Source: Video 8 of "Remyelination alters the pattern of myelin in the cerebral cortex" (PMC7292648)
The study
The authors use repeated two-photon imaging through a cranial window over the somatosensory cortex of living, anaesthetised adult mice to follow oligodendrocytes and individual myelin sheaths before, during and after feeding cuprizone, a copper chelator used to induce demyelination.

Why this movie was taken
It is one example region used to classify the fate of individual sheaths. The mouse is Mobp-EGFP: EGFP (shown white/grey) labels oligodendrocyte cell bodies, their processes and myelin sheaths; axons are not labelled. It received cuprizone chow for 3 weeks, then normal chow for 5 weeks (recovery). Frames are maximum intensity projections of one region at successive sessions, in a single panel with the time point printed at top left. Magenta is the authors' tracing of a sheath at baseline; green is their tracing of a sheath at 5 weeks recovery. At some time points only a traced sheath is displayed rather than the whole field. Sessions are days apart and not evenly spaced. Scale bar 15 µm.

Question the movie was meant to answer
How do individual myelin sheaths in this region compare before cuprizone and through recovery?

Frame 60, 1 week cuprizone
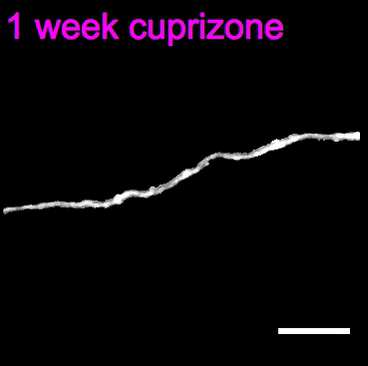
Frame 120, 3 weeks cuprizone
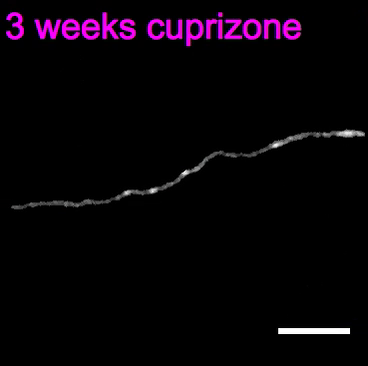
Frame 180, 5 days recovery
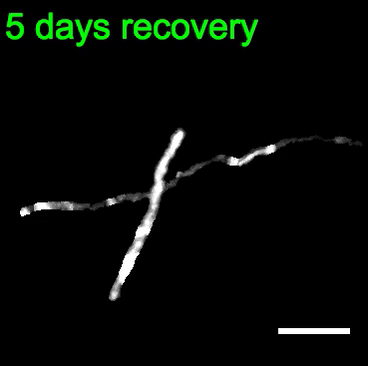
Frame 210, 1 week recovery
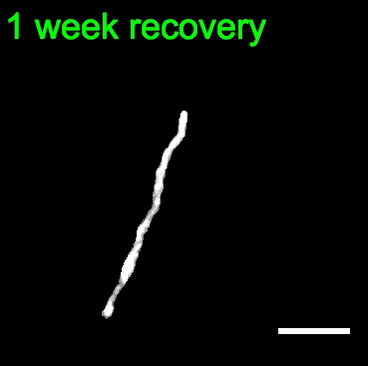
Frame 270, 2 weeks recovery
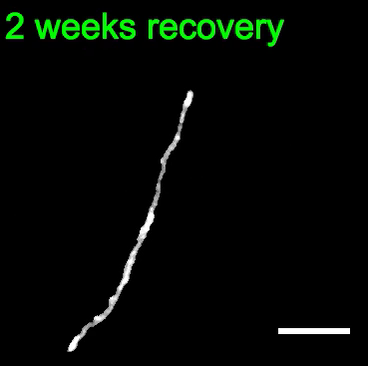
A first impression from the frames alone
New myelin is laid down while the old sheath still occupies its axon, which could help explain why that axon was passed over. Seen: at 5 days of recovery the new sheath, already about 39 µm long, crosses the baseline sheath, which is still traceable as a faint remnant. By 1 week the old one is no longer displayed, and no continuous sheath follows its path at 5 weeks. The neighbouring sheath in another movie of this region was already not displayed at 3 days and was replaced by 5 days. Established: new oligodendrocytes choose axons within a short window, and myelin debris can hinder remyelination. Inference: late clearance may leave an axon blocked during that window, so the timing of loss relative to new-cell maturation could help set replacement or permanent loss.

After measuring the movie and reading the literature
New sheath forms before old one fully disappears
In one mouse cortex region a new myelin sheath appears while a dying sheath it crosses is still traced, as the paper already shows, but much of the old sheath's signal then probably comes from other new sheaths crossing it, and nothing here shows that leftover myelin kept its nerve fibre from being re-wrapped.

The test that would decide this, last-visible time against replacement across many sheaths, cannot be run here. Depth, axon survival and background at 5 days cannot be checked either. What follows rests on one old and one new sheath, plus two further example movies.

Cuprizone kills oligodendrocytes slowly, so old sheaths fade while new cells are already working. The authors plot this overlap for cells (Figure 1I-K). For this sheath the timing is as the reader saw: at 5 days of recovery a 37 um new sheath crosses the old trace, and by 1 week only the new one is shown, later reaching about 60 um. The Video 8 caption and Figure 6B already print it.

The old trace at 5 days needs correcting. After steady dimming, 31% of its length jumps from a median of 67 to 246, the rest staying near 60. The profile matches the 5-week field along the path (r=0.79; 0 of 826 shifted paths as high). A separate projection gives r=0.67, while the five earlier sessions stay at or below 0.17. The bright pieces are most likely other sheaths caught in the tracing. Against a complete artefact, the faint part keeps some 3-day texture (r=0.40) and lies above the 5-week background. I put real old myelin at 5 days at about 70%.

Blockage is untested. One sheath cleared late and was lost; one, in Video 9, cleared early and was replaced. In Video 10 a fragment is still displayed at 1 week, yet a full sheath is present at 10 days. That counterexample is unclean: the fragment lies about 2 um aside, another sheath crosses nearby, and Figure 7A appears to label as 5 days the image the video labels 3 days. So the count is one for each half of the idea and one doubtful case against.

Simpler accounts are available. About a third of baseline internodes are not replaced, and replaced ones mostly had neighbours. After laser ablation isolated internodes are typically not re-established. The authors name chance, territory and landmarks. Whether this sheath was isolated is my inference. Bulk neurofilament signal is unchanged, which cannot speak for one axon.

I found no clearance-time test in what I read; a closely related 2023 paper was not available. What is left as new is a caution, seen for one sheath: late remnants in regions of new growth should be checked against crossing sheaths.

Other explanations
Causes of non-replacement, sharing the remaining 45%:
1. Late clearance blocked the axon (the reader's). For: 1 late sheath lost, 1 early sheath replaced (Videos 8 and 9); debris is a discussed inhibitor of oligodendrocyte formation. Against: chosen examples; contaminated 5 d signal; Video 10, 1 of 1 with caveats; old trace gone by 1 wk while new cells stay plastic for more than 1 week, although most length change is in the first 4 days, which favours the reader. About 12%.
2. Out of reach in depth, or cell at its sheath limit (about 51 sheaths per cell). For: projection only. Against: new sheaths cross the path in projection. About 20%.
3. Axon lost, sheath lingering. For: sheaths can outlast their axons by weeks (PMC12959408). Against: neurofilament signal in cortical layers II/III-IV is unchanged after recovery (Figure 1-figure supplement 2), a bulk measure that cannot speak for one axon. About 8%.
4. Re-wrapped later or outside the frame: untestable, about 5%.
Separate question: no real myelin left at 5 d, only tracing of crossing signal. About 30%.

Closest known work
Nearest opened: the source, PMC7292648. Same: this sheath, these sessions, printed. Left as new: only the caution that a late traced remnant can contain crossing sheaths, seen for 1 sheath.
PMC7525521 (Snaidero 2020, opened, passages): myelin removal is followed by new oligodendrocytes (half by 9 days); isolated internodes typically not re-established. Differs: timing of new cells, not clearance against the fate of one axon.
PMC8346564 (Call and Bergles 2021, opened, passages): isolated sheaths rarely replaced. Its methods report some axon loss, similar in control and cuprizone.
PMC12784134 (2026, opened, passages): restates overlap of loss and formation; microglia depletion raised deep-cortex oligodendrocyte density, with delayed clearance discussed. Differs: cells, not sheaths.
PMC12959408 (2026, opened, passages): sheaths outlast axons; bears on rival 3.
PMC10208560 (Chapman 2023): not available, known by title only ('synchronous remyelination'); possibly the closest, unjudged.

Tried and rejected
Patchy re-myelination of the old axon as the cause of the 5 d brightening: not preferred, because patches match 5 wk crossings; a transient sheath is not excluded. Video 9's new sheath as the source of the right-hand bright piece: rejected, it stops short of the path at 5 d. Video 10 as a clean refutation: rejected; offset, nearby crossing and apparent label mismatch. Its late fragment overlies 5 wk structure (median 58 at 5 d against 3 or less when shifted by 16 px or more), but that cannot tell replacement sheath from crossing sheath. Videos 5 and 7 for clearance timing: too few sessions.

